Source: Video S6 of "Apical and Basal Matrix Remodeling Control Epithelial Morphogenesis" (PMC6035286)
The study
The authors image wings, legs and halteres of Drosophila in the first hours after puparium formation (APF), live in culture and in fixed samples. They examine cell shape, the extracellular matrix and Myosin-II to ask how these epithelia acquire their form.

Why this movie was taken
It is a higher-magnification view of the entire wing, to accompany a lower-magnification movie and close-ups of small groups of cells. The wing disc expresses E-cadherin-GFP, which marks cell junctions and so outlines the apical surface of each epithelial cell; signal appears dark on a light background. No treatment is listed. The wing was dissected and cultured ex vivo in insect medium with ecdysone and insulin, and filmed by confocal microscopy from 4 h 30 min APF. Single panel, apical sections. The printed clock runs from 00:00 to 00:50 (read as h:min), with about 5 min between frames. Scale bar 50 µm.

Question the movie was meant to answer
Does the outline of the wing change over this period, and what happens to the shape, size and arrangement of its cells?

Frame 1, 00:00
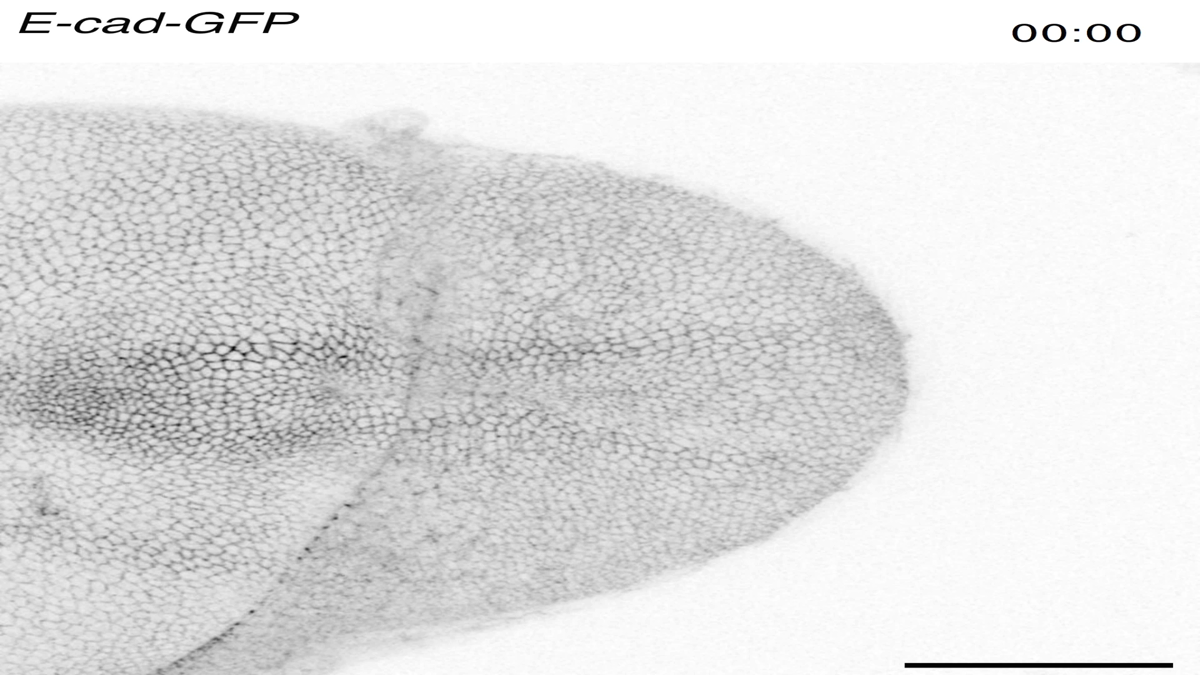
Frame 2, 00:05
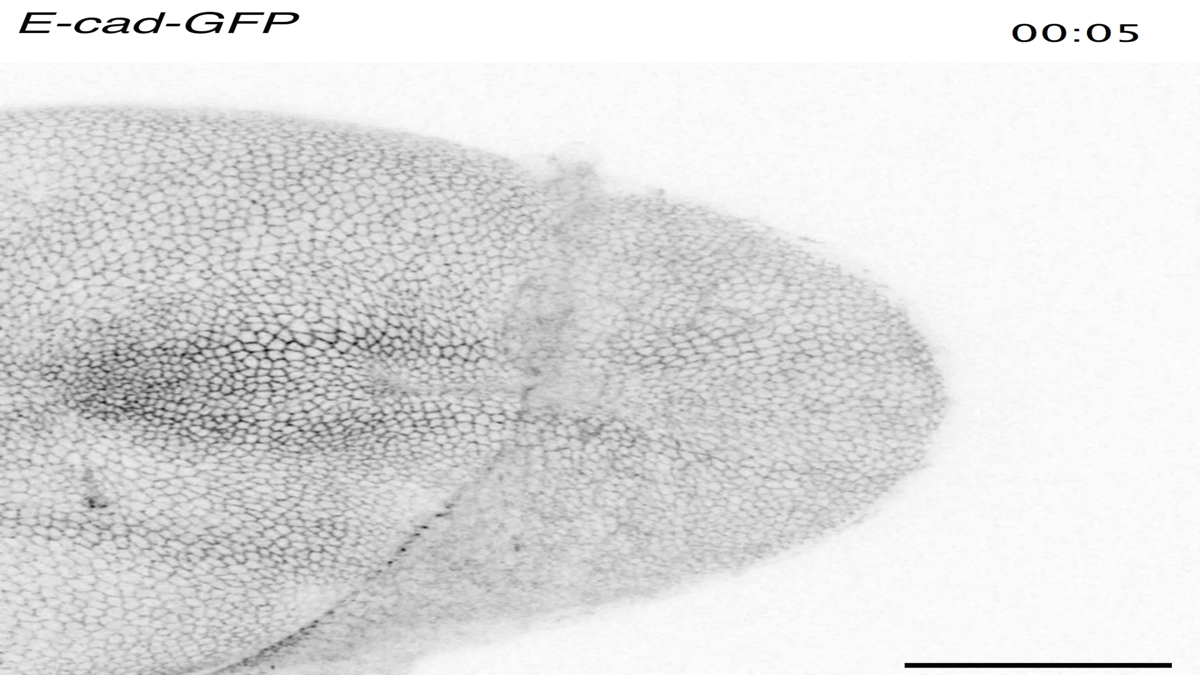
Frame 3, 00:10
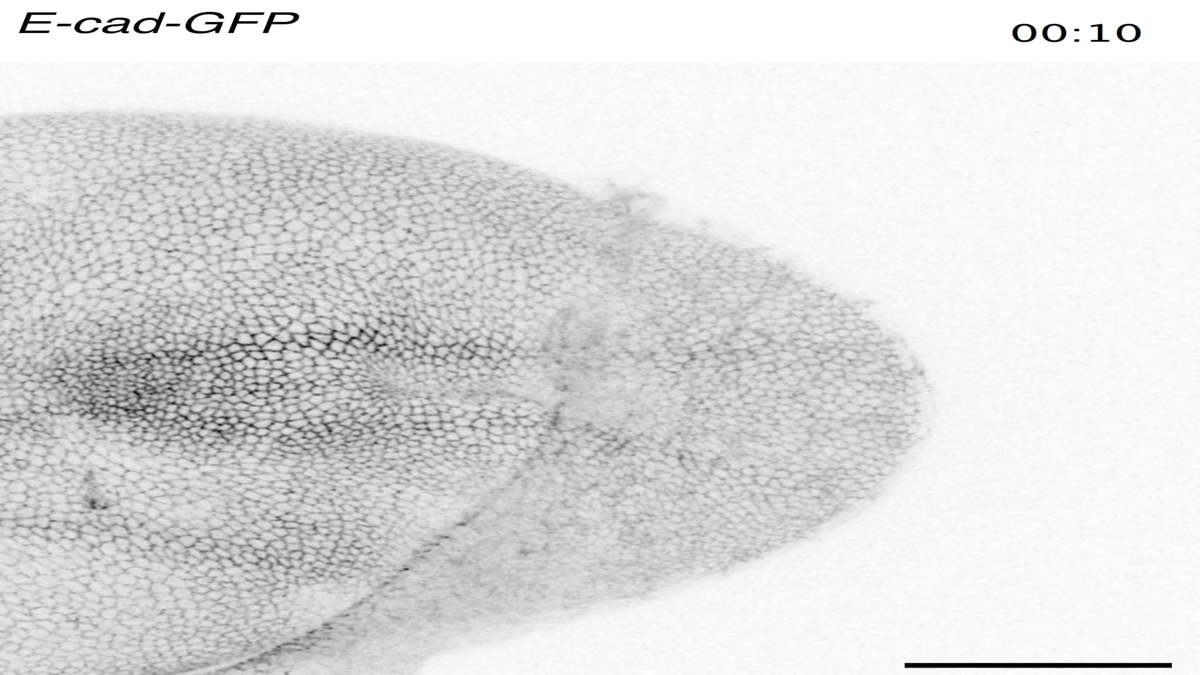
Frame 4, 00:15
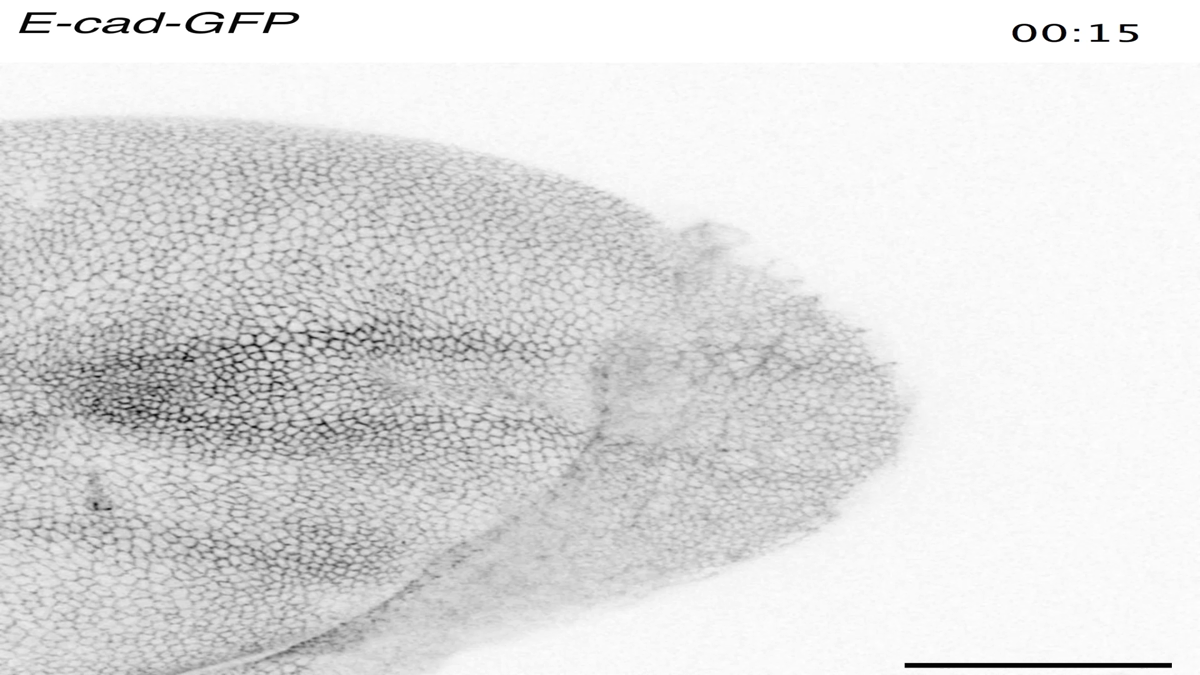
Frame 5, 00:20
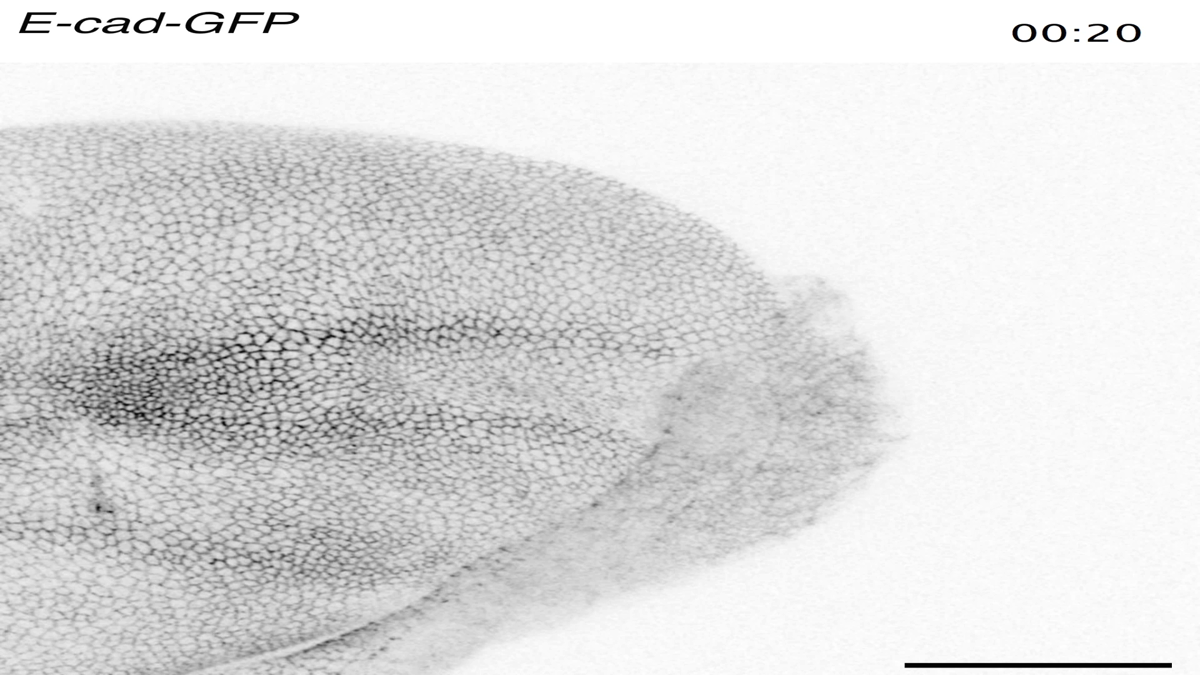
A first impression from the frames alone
The blade tip is pulled in and narrowed as the hood gathers on it, then recoils within one interval when the hood leaves. From 00:05 to 00:20 the covered end recedes by a few µm per frame and narrows, while proximal blade cells hardly move. Between 00:20 and 00:25 the hood disappears from the tip, which advances about 9-10 µm and broadens by roughly a third. Release of stored elastic deformation explains this better than growth, division or neighbour exchange in five minutes. Removal of the peripodial epithelium at about this age is known. The inference is that the departing cover transiently loads the tip and so delays its expansion. A tip curling out of the apical section, or handling, could contribute.

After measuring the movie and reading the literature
Wing tip springs into view when cover leaves
In one young fly wing, as the thin cell layer covering it slid off the tip, the tip seemed to shrink back and then sprang out within five minutes, but its cells did not look bigger afterwards, so the tip may have been bent or rolled out of view rather than squeezed.

What is missing comes first: one wing, one hood loss, no z-stack, no cut of the hood, and no tracking of the same tip cells across release. The only other testable movie, Video S1, shows no jump: 349 to 351 px from an internal landmark to the tip as its last hood remnant leaves, though that hood was nearly off already. Video S7 starts too late.

When a fly wing emerges at about 4-5 h after puparium formation, the thin peripodial epithelium slides off it. Here that hood gathers towards the tip for 20 min and is gone from it at 00:25, leaving a fragment beside the posterior edge.

The core observation holds. In 3 of 3 intervals from 00:05 to 00:20 the outlined tip recedes, about 2.9 µm each, while exposed cells barely shift. In the next interval it jumps 8.4 µm, and projected area beyond an approximately matched line rises by a third, against 2% in the following interval. Two details are corrected. The third is area; width at matched distances from the tip grows 6-17% and vein spacing 6-10%. And the proximal blade does move then: 100 tracked patches, nearly all proximal, rotate 4-9 degrees by region without areal expansion.

If a compressed tip were released, its cells should enlarge. In 3 of 3 distal windows apparent cell area does not: tip 205 (frame 4) to 183 (frame 6), exposed distal 202 to 195, intervein 191 to 194. Spacing agrees in the two windows tested, and the same measure detects later growth of tip cells, 183 to 219. Three things go the other way. Tip cells appear 12% smaller from frame 2 to 4 as the hood gathers; vein spacing widens; and blur under the hood could inflate early areas. The windows do not hold the same cells. Compression is disfavoured, not excluded.

More area at the same cell size suggests more cells in view. I infer that the distal blade was bent or rolled out of the projection and swung back (about 55%). Whether the hood did this (about 30%) or the explant simply rolled is untested.

The source paper does not describe the jump in the passages read or in Figures 1, 3 and S2; it assigns elastic restraint to the matrix. In the leg, bending before and straightening during peripodial retraction is published (PMC6589077). Aldaz 2013, the wing paper most likely to contain this, could not be opened. So this is at most a wing counterpart of a known leg event, seen once, and a caution about outline measurements across 00:20-00:25.

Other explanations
1. Release of in-plane elastic compression, the first reader's reading (about 15%). For: jump within one 5 min interval, quick plateau; vein spacing +6-10%; tip cells look 12% smaller while the hood gathers. Against: no cell enlargement on release in 3 of 3 distal windows, no expansion of tracked, mostly proximal tissue, no tip advance in S1. Not excluded, because the same tip cells were not followed.

2. Handling, refocus or passive rolling of the explant, not caused by a hood load (about 25% as the cause; it overlaps with the pose explanation and would be the non-biological form of it). For: the whole visible blade rotates in the same interval; one wing. Against: the clock gives an ordinary 5 min step and the tip recedes in the 3 intervals before, as the hood gathers.

3. Growth, division or neighbour exchange in 5 min (under 3%). Against: rearrangement about 0.03 per cell per hour and few mitoses in Figure 3.

4. Outline error from hood debris alone (about 2%). In frame 5 debris protrudes beyond the blade, so it should hide part of the jump rather than make it.

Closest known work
Nearest paper opened: PMC6589077 (passages), leg disc. Elongation slows as the peripodial layer reaches full stretch, the leg often bends dorsally (56/94), 'during PE retraction, the leg straightens', and elongation resumes after removal, 'most probably free from external constraint'. Same: bending under the cover, straightening as it retracts. Left as new: a wing, and one abrupt jump of the tip within 5 min; neither is established beyond this single event. It cites Aldaz et al. 2013 for wing peripodial contraction folding the disc proper.
PMC3736102 (Aldaz 2013): tried, not available; it may already contain the wing result.
PMC11637009 (passages opened), wing eversion: peripodial removal around 4 h APF, pouch shape changes largely independent of other events. Differs: earlier pouch folding, no tip release in the passages read.
PMC6035286 (source, opened): matrix, not peripodial layer, as elastic restraint.

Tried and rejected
Plain patch matching across 00:20-00:25 found 12 patches; a growing match failed distally; a longer run returned nothing; an affine search gave 102 inliers, almost all proximal, 100 of them used. Tracking cells under the hood gave 3-7 inconsistent matches per interval and was discarded, so the recession rests on the outline. In-plane compression was tested by cell area and Fourier spacing and is disfavoured, not excluded; the frame-5 tip spacing was unusable (peak 21.7 px against centroid 12.7). Vertical µm conversion rejected. Other movies: S1 no jump, S7 uninformative.

